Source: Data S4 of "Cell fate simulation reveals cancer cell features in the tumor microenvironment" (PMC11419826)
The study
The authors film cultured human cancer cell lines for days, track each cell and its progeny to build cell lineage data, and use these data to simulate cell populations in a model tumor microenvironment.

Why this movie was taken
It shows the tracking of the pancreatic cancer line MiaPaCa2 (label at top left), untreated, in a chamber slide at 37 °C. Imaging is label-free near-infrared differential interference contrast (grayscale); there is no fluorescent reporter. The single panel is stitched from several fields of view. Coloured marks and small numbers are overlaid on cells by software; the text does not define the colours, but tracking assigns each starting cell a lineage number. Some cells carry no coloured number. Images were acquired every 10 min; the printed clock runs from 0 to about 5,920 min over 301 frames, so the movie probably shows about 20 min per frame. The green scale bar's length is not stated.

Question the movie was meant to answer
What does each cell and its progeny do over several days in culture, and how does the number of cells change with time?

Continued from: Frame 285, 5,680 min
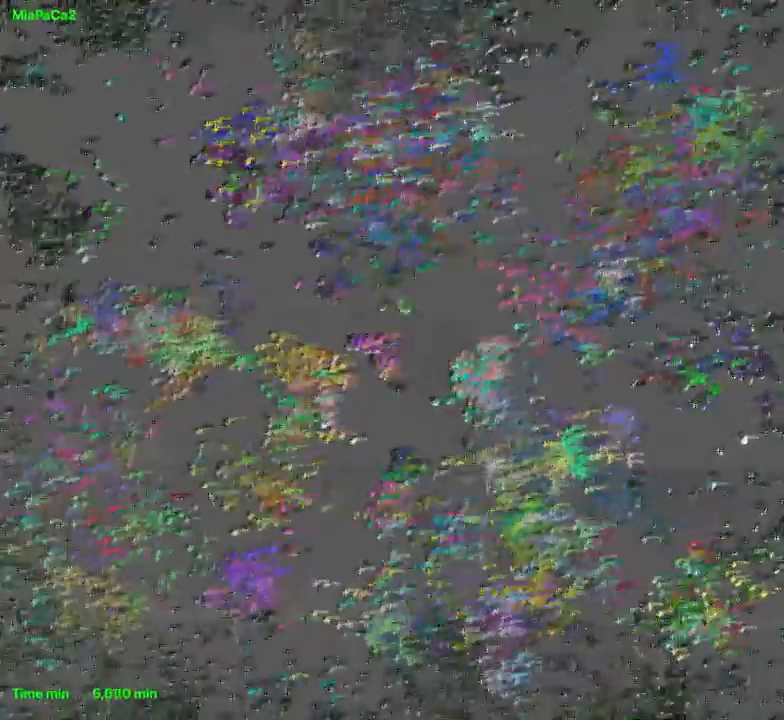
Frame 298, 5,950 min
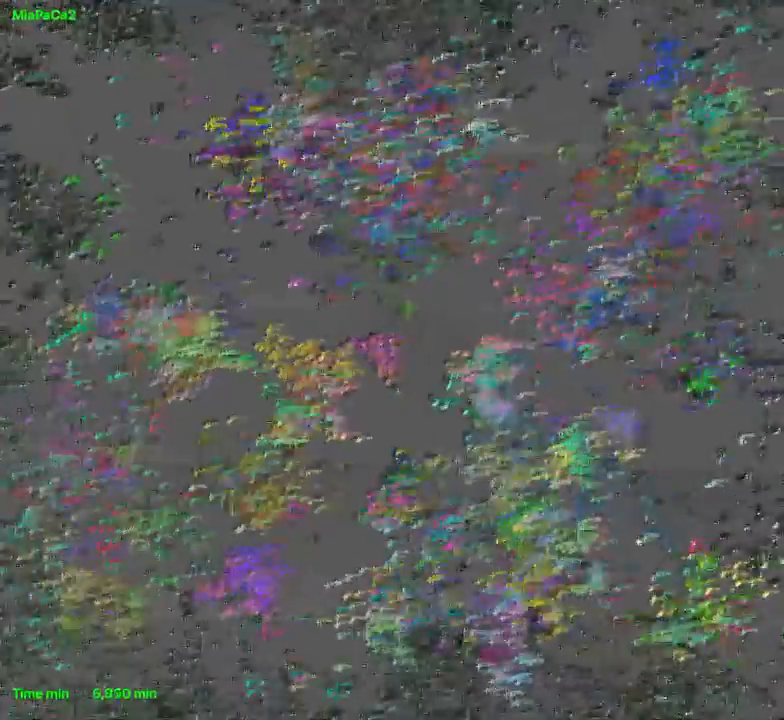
The MiaPaCa2 population ends this four-day record still rearranging on open substrate; no increase in distinguishable bodies shows over the last 4.5 hours, but crowding and overlaid marks now hide many cells. Near the right margin, a loose set of similarly marked cells, probably one family, draws into a tight patch by 5,950 min, too fast to need division; crawling together and contraction explain it better. The lower-right cluster flattens along its lower edge instead, while cells trailing beneath the merged upper field thin out. Left of the large lower group, edge cells lie stretched into bare space, probably by protrusion.

The small central patch now nearly touches its left-hand neighbour as the gap closes; its family covers about twice the floor it did at 2,930 min, a modest expansion. The bright body near the right margin loses contrast but keeps its place and number, without dividing or crawling.

Over the whole movie, distinguishable bodies rise about sixfold, from roughly 235 to at least 1,500, so divisions expanded the population strongly but unevenly, while motility repeatedly remixed it. A few compact cells dimmed abruptly or shrank and left still remnants, as dying cells would; only the lineage records can give true counts.

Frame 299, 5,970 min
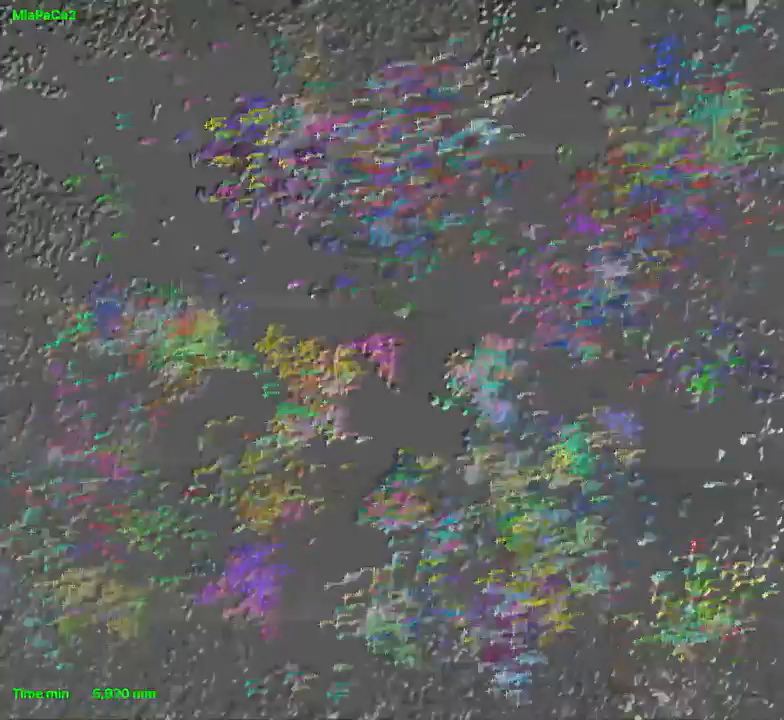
The MiaPaCa2 population does not visibly reorganise in this last step, about 20 minutes ending near 5,970 min. The column right of the centre, the large group below it and the lower-right cluster keep their outlines, and the small central patch still lies against its left-hand neighbour. This is expected: the rearrangements seen earlier took hours, and one interval is too short for crawling or a few divisions to reshape a group. The final frame is sharper, so cells that seem newly distinct are not evidence of division.

The bright, numbered body near the right margin is plainly still there, so it neither vanished nor respread; its lack of movement and division still suggests poor adhesion, arrest or early death. Dense cells without coloured numbers at the upper left and left margin show that the marked families are only part of the culture. An earlier study that tracked cells in this way left out lineages whose progeny moved out of view [PMC9560164], which could explain why unmarked cells gather at the margins. Bare substrate still separates many groups.

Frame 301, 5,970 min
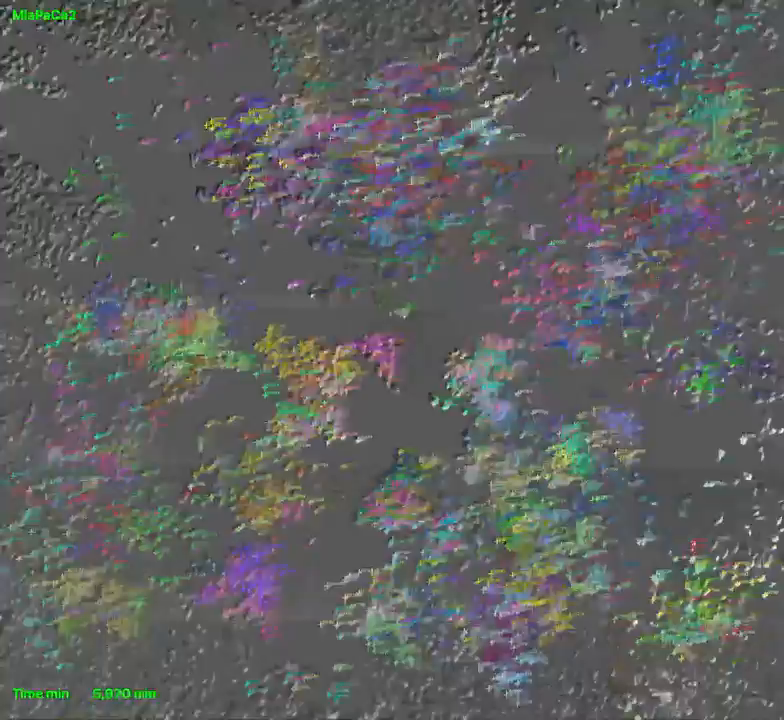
The MiaPaCa2 cells show no visible change here, and none is expected: the clock still stands near 5,970 min, so this is probably the final time point repeated. Cell outlines, contacts and the spaces between groups match throughout, including the merged upper field and the small central patch against its neighbour. The stillness therefore says nothing about slowed motility, cell-cycle arrest or contact inhibition.

The culture's end state remains uneven, with crowded groups beside open substrate. If similar marks denote one lineage, some families still occupy coherent patches, such as the lower-left one, while others are interspersed in the upper field. Local proliferation combined with variable crawling and weak cohesion would probably produce both patterns. The bright bodies near the right margin are unchanged, so their fate stays unresolved.

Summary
MiaPaCa2 cells grow as a loosely cohesive, motile population: division adds cells while crawling and changing contacts redistribute them. Mutant KRAS and TP53 with loss of p16 [PMC4756684] fit persistent cycling, and a quasi-mesenchymal state [PMC11640004] fits the loose groups, although E-cadherin has been detected in the line [PMC4756684], so weak cohesion here is inferred from behaviour. At 0 min, single cells and small groups cover about 8% of the floor. By 770–1,530 min, cells spread and probable divisions appear, with about an hour of rounding in one case and daughters separating within hours. By 2,930 min, many founders have become patches; by 4,490 min, neighbouring patches meet, and by 5,970 min (about 4.1 days) several broad, porous fields leave bare gaps between them.

Distinguishable bodies rise about sixfold, from roughly 235 to at least 1,500, doubling in about 28 hours over the first 2.5 days. The count rises more slowly later, but crowding hides cells and the area carrying coloured marks still about doubles from 4,490 to 5,950 min, so a true slowdown is not established. Groups also contract, loosen and lose contacts within hours.

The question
The movie answers this partly. The untreated population clearly increases over four days, with bare space remaining. Individual divisions are probable at about 590–610, 1,490–1,530, 2,050, 2,400–2,490 and 4,590–4,670 min, where one cell gives way to two. Deaths are probable but not proved: at about 750 and 2,650 min compact cells abruptly lose their brightness, and one shrinks away by about 5,410 min, each leaving a small unmoving remnant. No fusion was resolved. If similar marks denote one lineage, expansion is unequal. Exact counts, doubling times and pedigrees need the tracking records, since crowded cells and overlaid marks obscure individuals and many marginal cells carry no coloured mark.

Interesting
1. Lineage output differs widely. The single marked cell just above the small central patch yields only a small group, whose marked area stops growing after about 2,930 min, whereas the family in the lower-left patch expands from two or three cells to roughly 40 distinguishable bodies. Slow cycling, death, emigration or lost tracks could explain this. Confidence is moderate; compare intermitotic times between sisters and families, then test inheritance by subcloning.

2. Some families stay together while others mix. The lower-left and upper-right families remain coherent at 4,490–5,970 min; families in the upper field intermingle. Sisters also differ: one pair parts within about three hours, another stays adjacent for more than seven. Heritable adhesion or motility differences are possible, but starting density could suffice. Confidence is moderate in the pattern, low in the cause; replate isolated clones at equal density, alone and mixed, and measure dispersal.

3. Some cells stay compact far longer than mitosis before an apparent end. One left of the centre holds its shape for about 25 hours before it suddenly dims, and one near the right margin stays round for about 22 hours before it shrinks and fades. This could be arrest or poor adhesion followed by death. Confidence is high in persistence, moderate in death, low in cause; image a FUCCI cell-cycle reporter, a chromatin label and a caspase-3/7 dye.

